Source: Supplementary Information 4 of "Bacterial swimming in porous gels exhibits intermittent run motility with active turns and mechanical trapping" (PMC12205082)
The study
The authors film single cells of the soil bacterium Pseudomonas putida KT2440, a rod with a tuft of flagella at one end, in semisolid agar (0.25% or 0.3%). They track wild-type cells and two flagellar-motor stator mutants (ΔmotAB and ΔmotCD) and compare the tracks with a mathematical model.

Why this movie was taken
It appears to be one of the example recordings of cells moving in the gel. The caption gives no details, so the strain and agar concentration are unsure. The grey image and the clock fit the phase-contrast recordings, made 30 µm above the dish bottom with a 20x objective at 20 frames per second, at the edge of the spreading culture. There is no fluorescent marker. The cyan line is not explained; it is presumably the tracked path of the cell. Single panel; the printed clock runs from 0.00 to 5.05 s, about 0.05 s per frame. Scale bar 10 µm.

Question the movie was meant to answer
How does a single bacterium move through an agar gel over time, in speed and direction?

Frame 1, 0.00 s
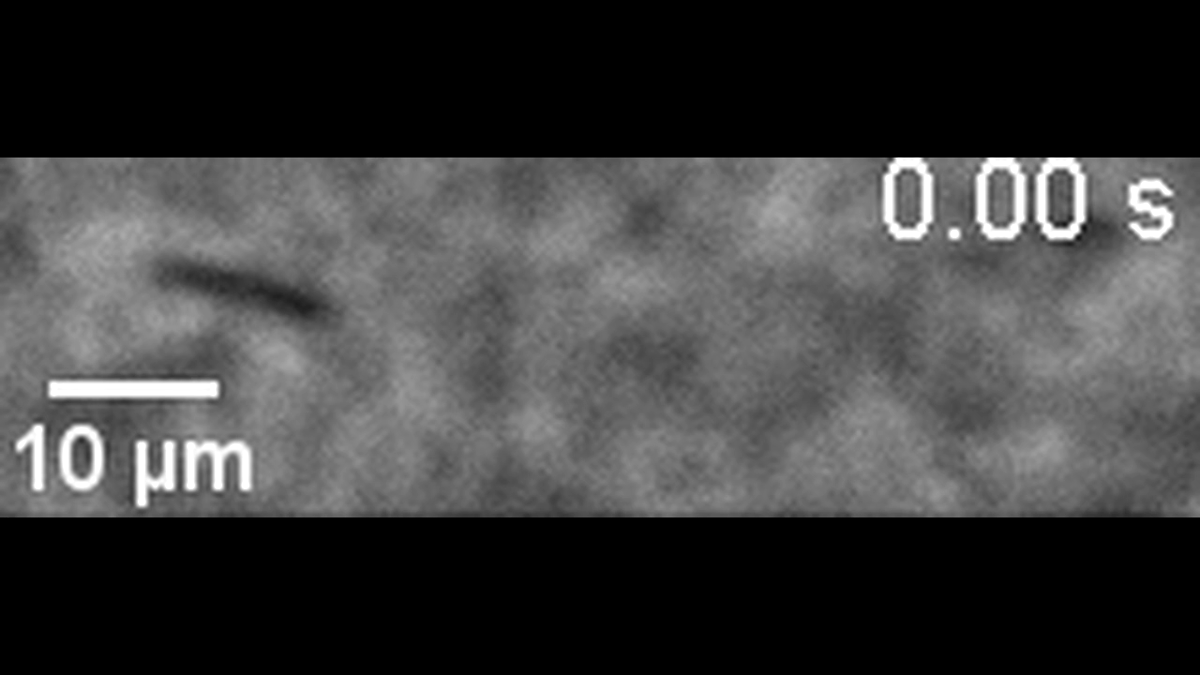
The system is a single Pseudomonas putida cell, a rod driven by a tuft of flagella at one pole, threading through a semisolid agar mesh. Each flagellum is a helical filament turned by a rotary motor, whose stator units, MotAB and MotCD, pass ions across the inner membrane, probably protons as in other pseudomonads, and convert that flow into torque. In studies in liquid, the bundle pushes the cell, pulls it when the motors reverse, or wraps around the body and drives it like a screw. In agar, fibres can block the way, so progress should depend on finding open pores and on backing out of dead ends. The movie tests how these properties shape speed and direction over about five seconds.

At the start, one cell lies in focus as a dark, nearly straight rod, so its long axis, the likely line of travel, is in the image plane. It is roughly 10 µm long, long for this species; it may be elongated or close to division, though no constriction is resolved. The flagella are too thin to see here, so the flagellated pole is unknown. The mottled surroundings do not resolve the pores, and a single frame cannot say whether the cell is swimming or trapped.

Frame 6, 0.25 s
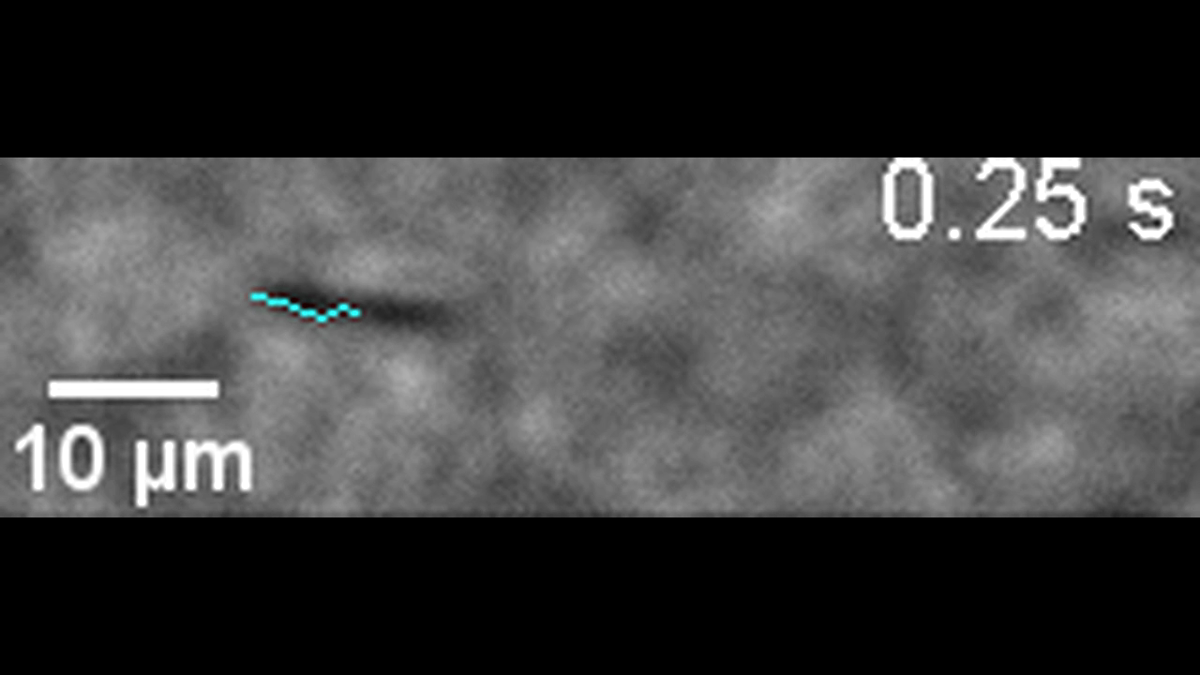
The cell is swimming, not trapped: its motors drive it lengthwise through connected open space in the gel. It advances about 6 µm in 0.25 s, averaging roughly 25 µm/s, far beyond what diffusion could do for a rod this size. The same pole leads throughout, so there is no reversal. Whether the flagella push, pull or wrap around the body remains unresolved.

Progress is uneven. The cell covers nearly 2 µm per frame at first, then about 1 µm from 0.10 s onward, just as its heading changes. At 0.15 s the front half has swung to a shallower angle while the rear keeps the old tilt, and the rear then follows until the rod is nearly straight again. The leading pole has probably been deflected by agar, with contact costing speed, though tilting out of focus could contribute. The mid-body kink makes a pre-division pair, hinged at the septum, more plausible. The small zigzag in the track may partly reflect centroid error.

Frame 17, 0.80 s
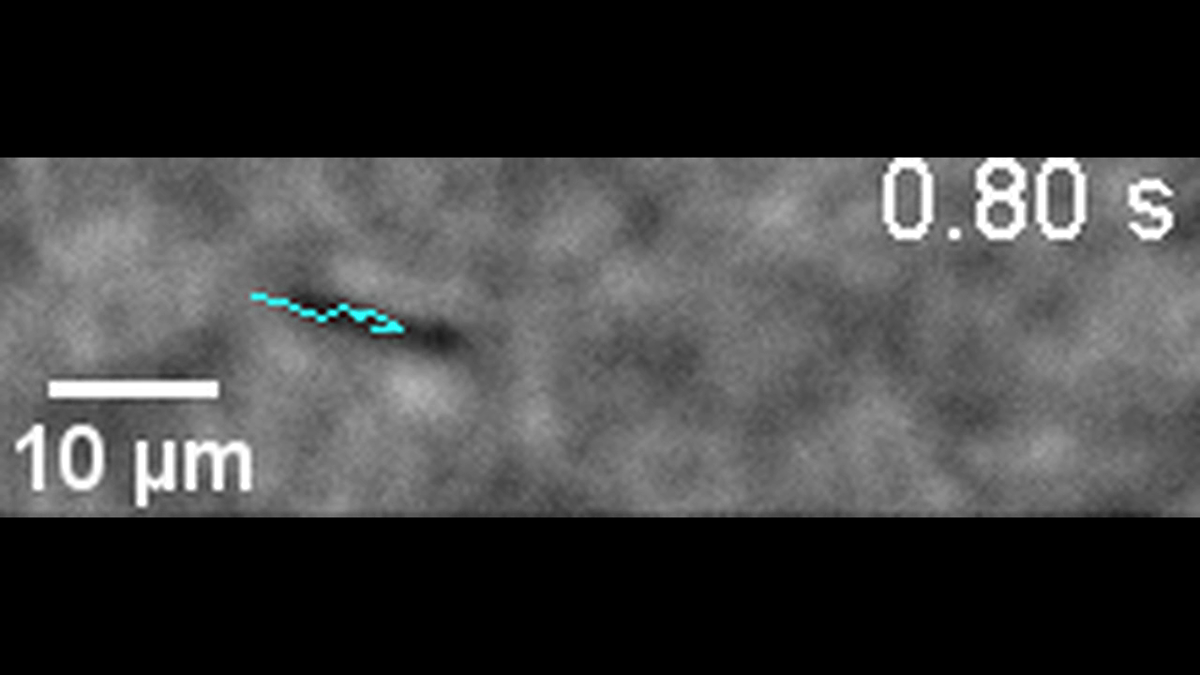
The cell runs into a dead end and begins to back out. It was almost stalled from 0.25 to 0.45 s, gaining under 1 µm, then pushed on about 2 µm by 0.60 s, its leading half bending to a steeper heading as if slipping past or along an agar obstacle. It gained nothing more by 0.70 s, so the leading pole is probably lodged against the mesh while the motors still turn.

By 0.80 s the cell has moved backward by 1 to 1.5 µm in about 0.1 s, near 10 to 15 µm/s, without turning around, and the track folds back on itself. Both poles shift together, so this is travel of the whole cell, not a change in bend. That is too fast for diffusion of such a long rod. The likeliest cause is a switch in motor rotation, which in liquid makes P. putida swap its trailing pole; elastic recoil of the compressed gel or bent cell could also give a short backward jump. Continued retreat would favour motor reversal. The bending during the push, then partial straightening, suggests mechanical loading of the flexible body.

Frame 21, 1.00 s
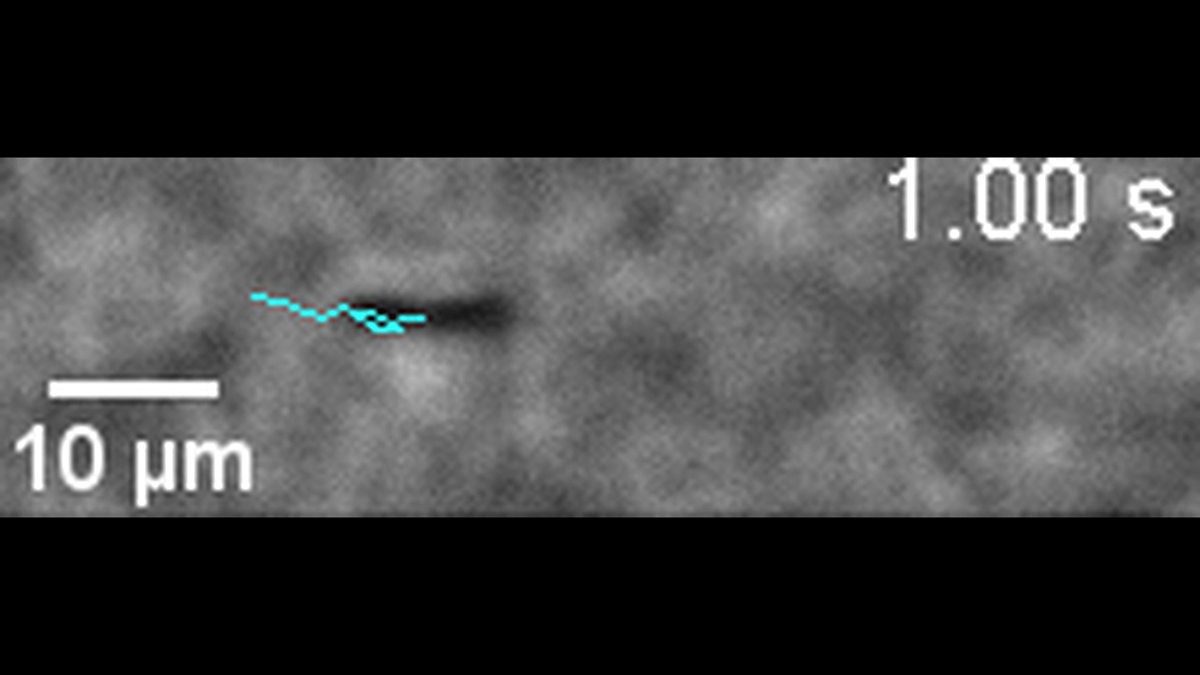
The cell escapes the dead end: after a brief retreat it reorients and drives forward along a new heading, with the same pole leading. It backs up by another 0.5 to 1 µm by 0.85 s, making about 2 µm in 0.15 s, and then turns around its motion, not its body. By then the leading half has already swung away from the blocked direction while the rear keeps some of its old tilt. The rear is aligning by 0.90 s, a turn of roughly 15 to 20°. The cell then gains over 1 µm per frame, about 25 to 30 µm/s as in the opening run, and its leading pole passes beyond where it had stuck.

The retreat did not slow before it ended. Elastic recoil should be fastest at release and then fade, so this slightly favours a brief motor reversal and switch back, though three frames cannot settle it. Either could have freed the pole to find another opening, probably by agar contact or flagellar side forces. The renewed mid-body bend at 0.95 s, nearly gone by 1.00 s, fits a flexible or hinged body following its front through a curved passage.

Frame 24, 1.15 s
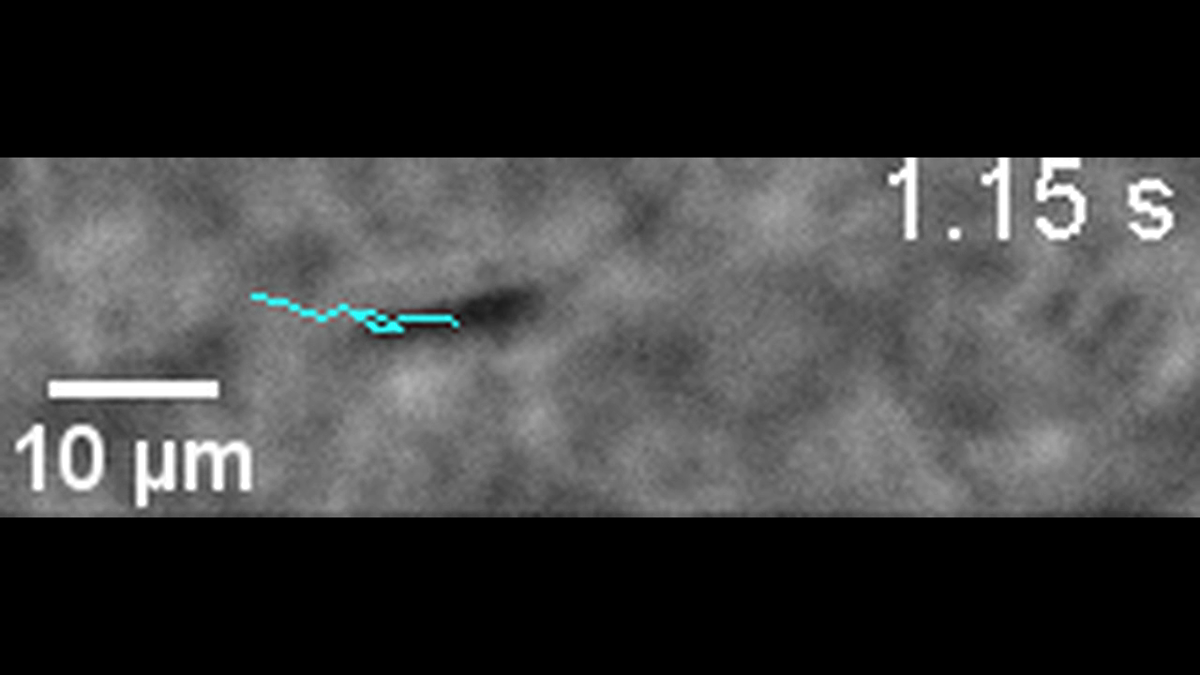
The cell's free run ends almost at once, and it starts changing heading without backing up. It gains nearly 2 µm by 1.05 s, then its body centre and leading pole stay put through 1.10 s and creep less than 0.5 µm by 1.15 s. During this stall the leading half swings about 15 to 20° away from the line of travel, in the same sense as the previous turn, while the rear lags and the body bends again.

The leading pole has probably met another agar obstacle and is being deflected along it by continued flagellar thrust. A pause in motor drive cannot be excluded, but would not by itself explain the directed swing. Reorientation therefore does not always need a visible retreat. The rear half looks fainter, so some tilt out of focus may add to the apparent bend.

Ahead, diffuse oblique fringes appear at 1.05 s, probably from a second cell in another plane, too far away to be touching this one.

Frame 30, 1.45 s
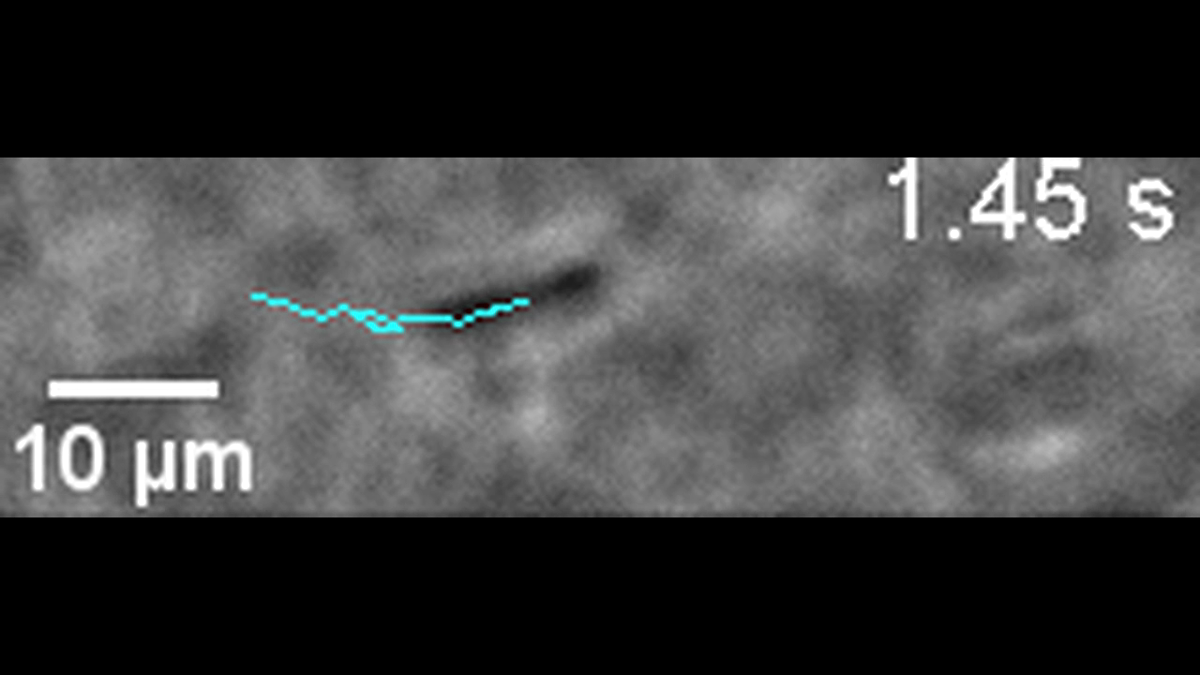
The cell gets past the obstacle without a visible retreat: its deflected leading half finds a path and the rest of the body follows. By 1.25 s the leading pole has advanced about 2 µm, and the lagging rear has swung into line, leaving the rod nearly straight on its new heading. This supports deflection under continued thrust over a pause in motor drive.

The cell then catches again. From 1.30 to 1.40 s its centre and leading pole barely move, probably because agar resists the front while the motors keep pushing. At 1.45 s centre, leading pole and rear pole all advance about 2 µm in one frame, near 40 µm/s, as the front turns slightly steeper. The whole cell has slipped forward, so this is a real release from the obstacle. Overall, the cell gains about 4 µm in 0.3 s, roughly half its free-run speed.

The distant fringes have swept several micrometres into view since 1.05 s while rotating to a shallower angle. The probable second cell is therefore swimming and turning too, in its own plane.

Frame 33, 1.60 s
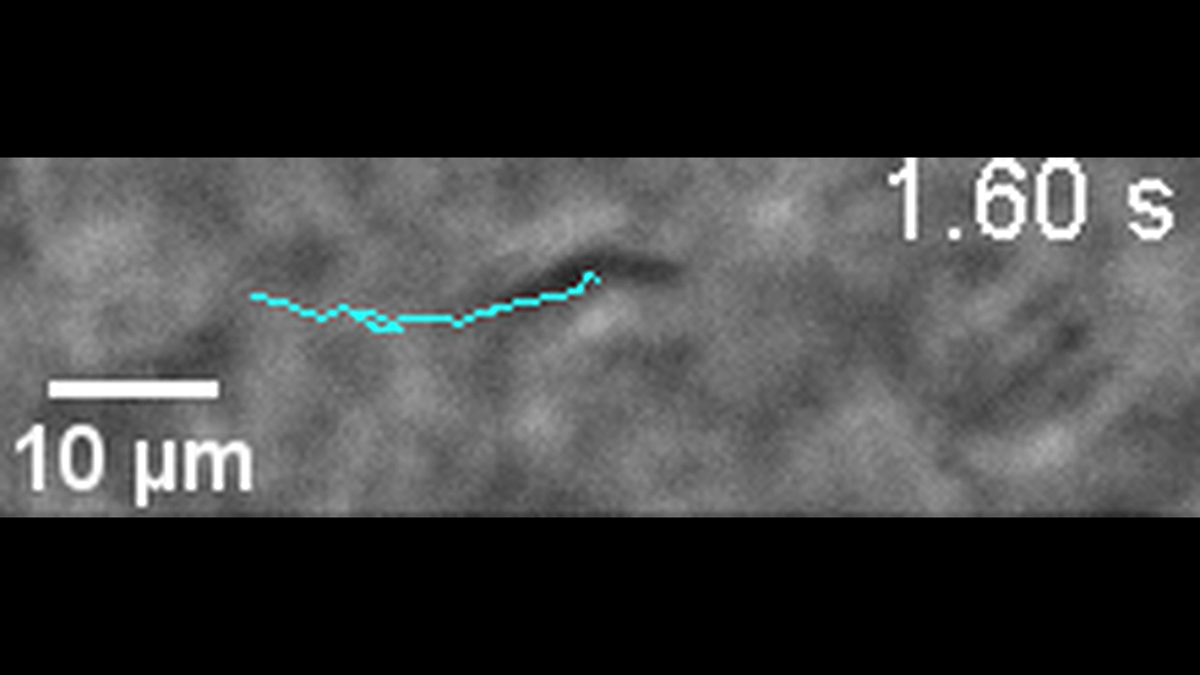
The cell slips free, then meets new resistance and bends sharply at mid-body. By 1.50 s its centre and leading pole have each advanced about 3 µm in a single frame, roughly 60 µm/s and the fastest step so far, while the rod straightens. Renewed propulsion through an opening, perhaps aided by release of elastic strain, could explain the burst.

At 1.55 s the leading pole gains less than 1 µm, the front half swings opposite to the recent turns, the rear half steepens, and the middle bulges sideways. The track's sudden sidestep is mostly this bending, not sideways swimming. Buckling under thrust from behind fits best and slightly favours a pushing bundle, though a pulled or wrapped cell could also bend around an agar obstacle. By 1.60 s the pole has slid about 1 µm along its new heading and the bend has eased a little, again without retreat.

The distant fringes steepen again, so the probable second cell may be swivelling in place.

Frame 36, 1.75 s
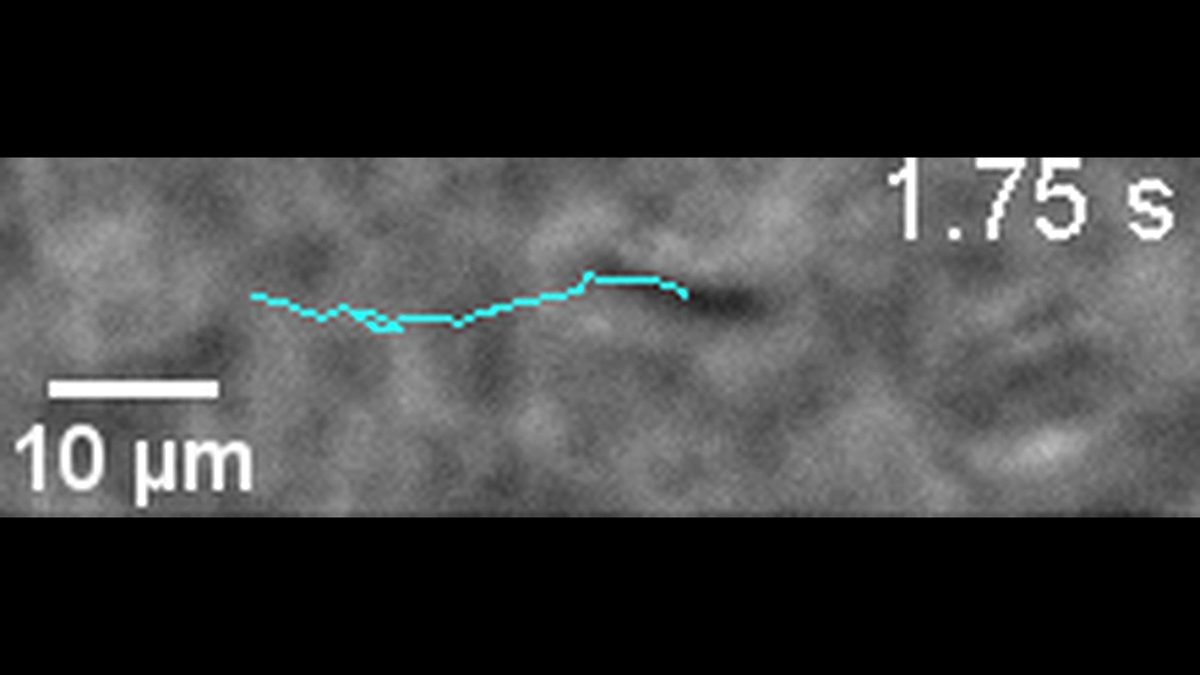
The cell slips through the tight spot in a burst, then stops abruptly. By 1.65 s its leading pole and centre have both advanced 3 to 4 µm in one frame, about 60 to 80 µm/s, matching or exceeding the earlier burst. Release of stored bending strain may again add to motor thrust.

During this burst the arch stays at nearly the same place in the gel, so it shifts toward the rear of the body as the cell passes. That favours the cell bending along a curved agar passage over buckling or a fixed septal hinge, and weakens the earlier argument for a pushing bundle.

By 1.70 s the cell has gained a further 1.5 to 2 µm, an ordinary run speed of 30 to 40 µm/s, but its front half has swung the other way, reversing the bend. It swings back by 1.75 s with almost no advance or retreat, so the stall begins only here, as if the caught front were probing the mesh under continued thrust. The fainter rear probably tilts out of focus.

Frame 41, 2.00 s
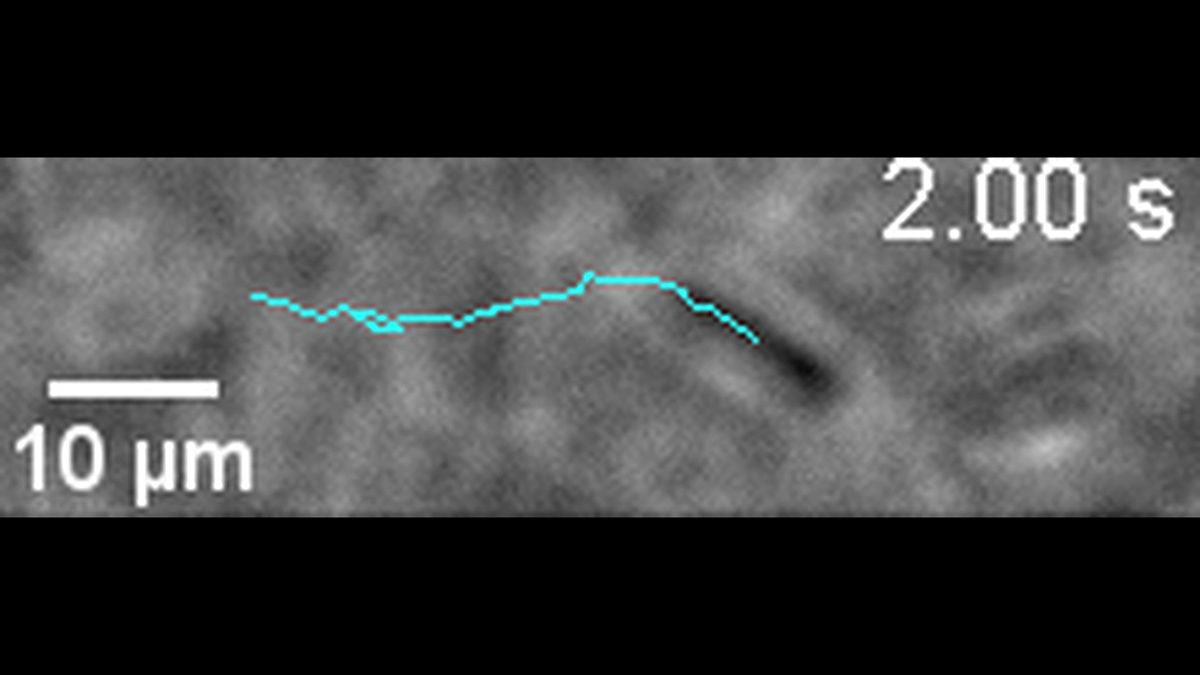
The cell steers out of the stall by turning its leading half first, then gradually regains speed along the new heading, with no retreat. From 1.75 to 1.90 s its centre gains only about 0.6 to 1 µm per frame (12 to 20 µm/s) while the front swings roughly 20° and the rear lags along the earlier curve. As the rear follows and the rod straightens, the steps lengthen to about 1.6 µm by 2.00 s, near 30 µm/s and similar to the opening run. The front has turned about 30° in all.

The bend probably marks a curved opening that the flexible body follows. This smooth pickup, unlike the two abrupt bursts, fits steady motor thrust against falling resistance better than release of stored strain. The front's swings just before now look more like probing that ended in a usable path, though random deflection would look the same.

The distant fringes barely change, so the probable second cell makes no visible progress.

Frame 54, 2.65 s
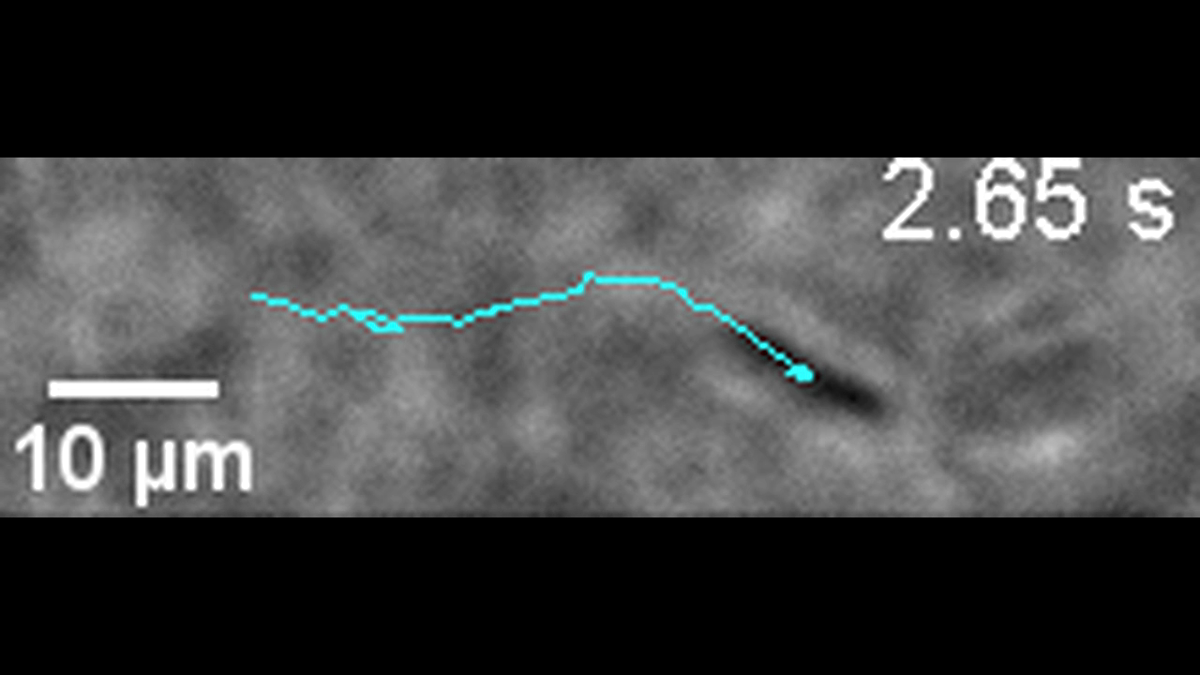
The cell finishes its run, then lodges in its longest stall so far, slipping slightly backward before its front sweeps from side to side. It gains about 4 µm by 2.10 s, near 40 µm/s. Over the next 0.15 s both poles slide back along the body axis by about 1 µm, roughly 7 µm/s. By 2.35 s the cell has recovered most of that loss, then makes almost no net headway. The track collapses into a knot about 1 µm across. This small second retreat could be elastic rebound from the agar or a very brief motor reversal.

The leading half turns steeply away from the rear's heading by 2.30 s, swings back through it by about 30 to 35° to bend the other way at 2.55 s, and nearly straightens by 2.65 s. The rear changes angle much less, so it may lie in a narrow passage while the front probes a wider pore; a bent body rolling against its turning flagella could look similar. Swings this large are unlikely to be thermal alone, so the motors probably still turn. Bending both ways about mid-body makes a flexible division site plausible again. Probing has not yet found an exit, so forward thrust alone may not free this cell.

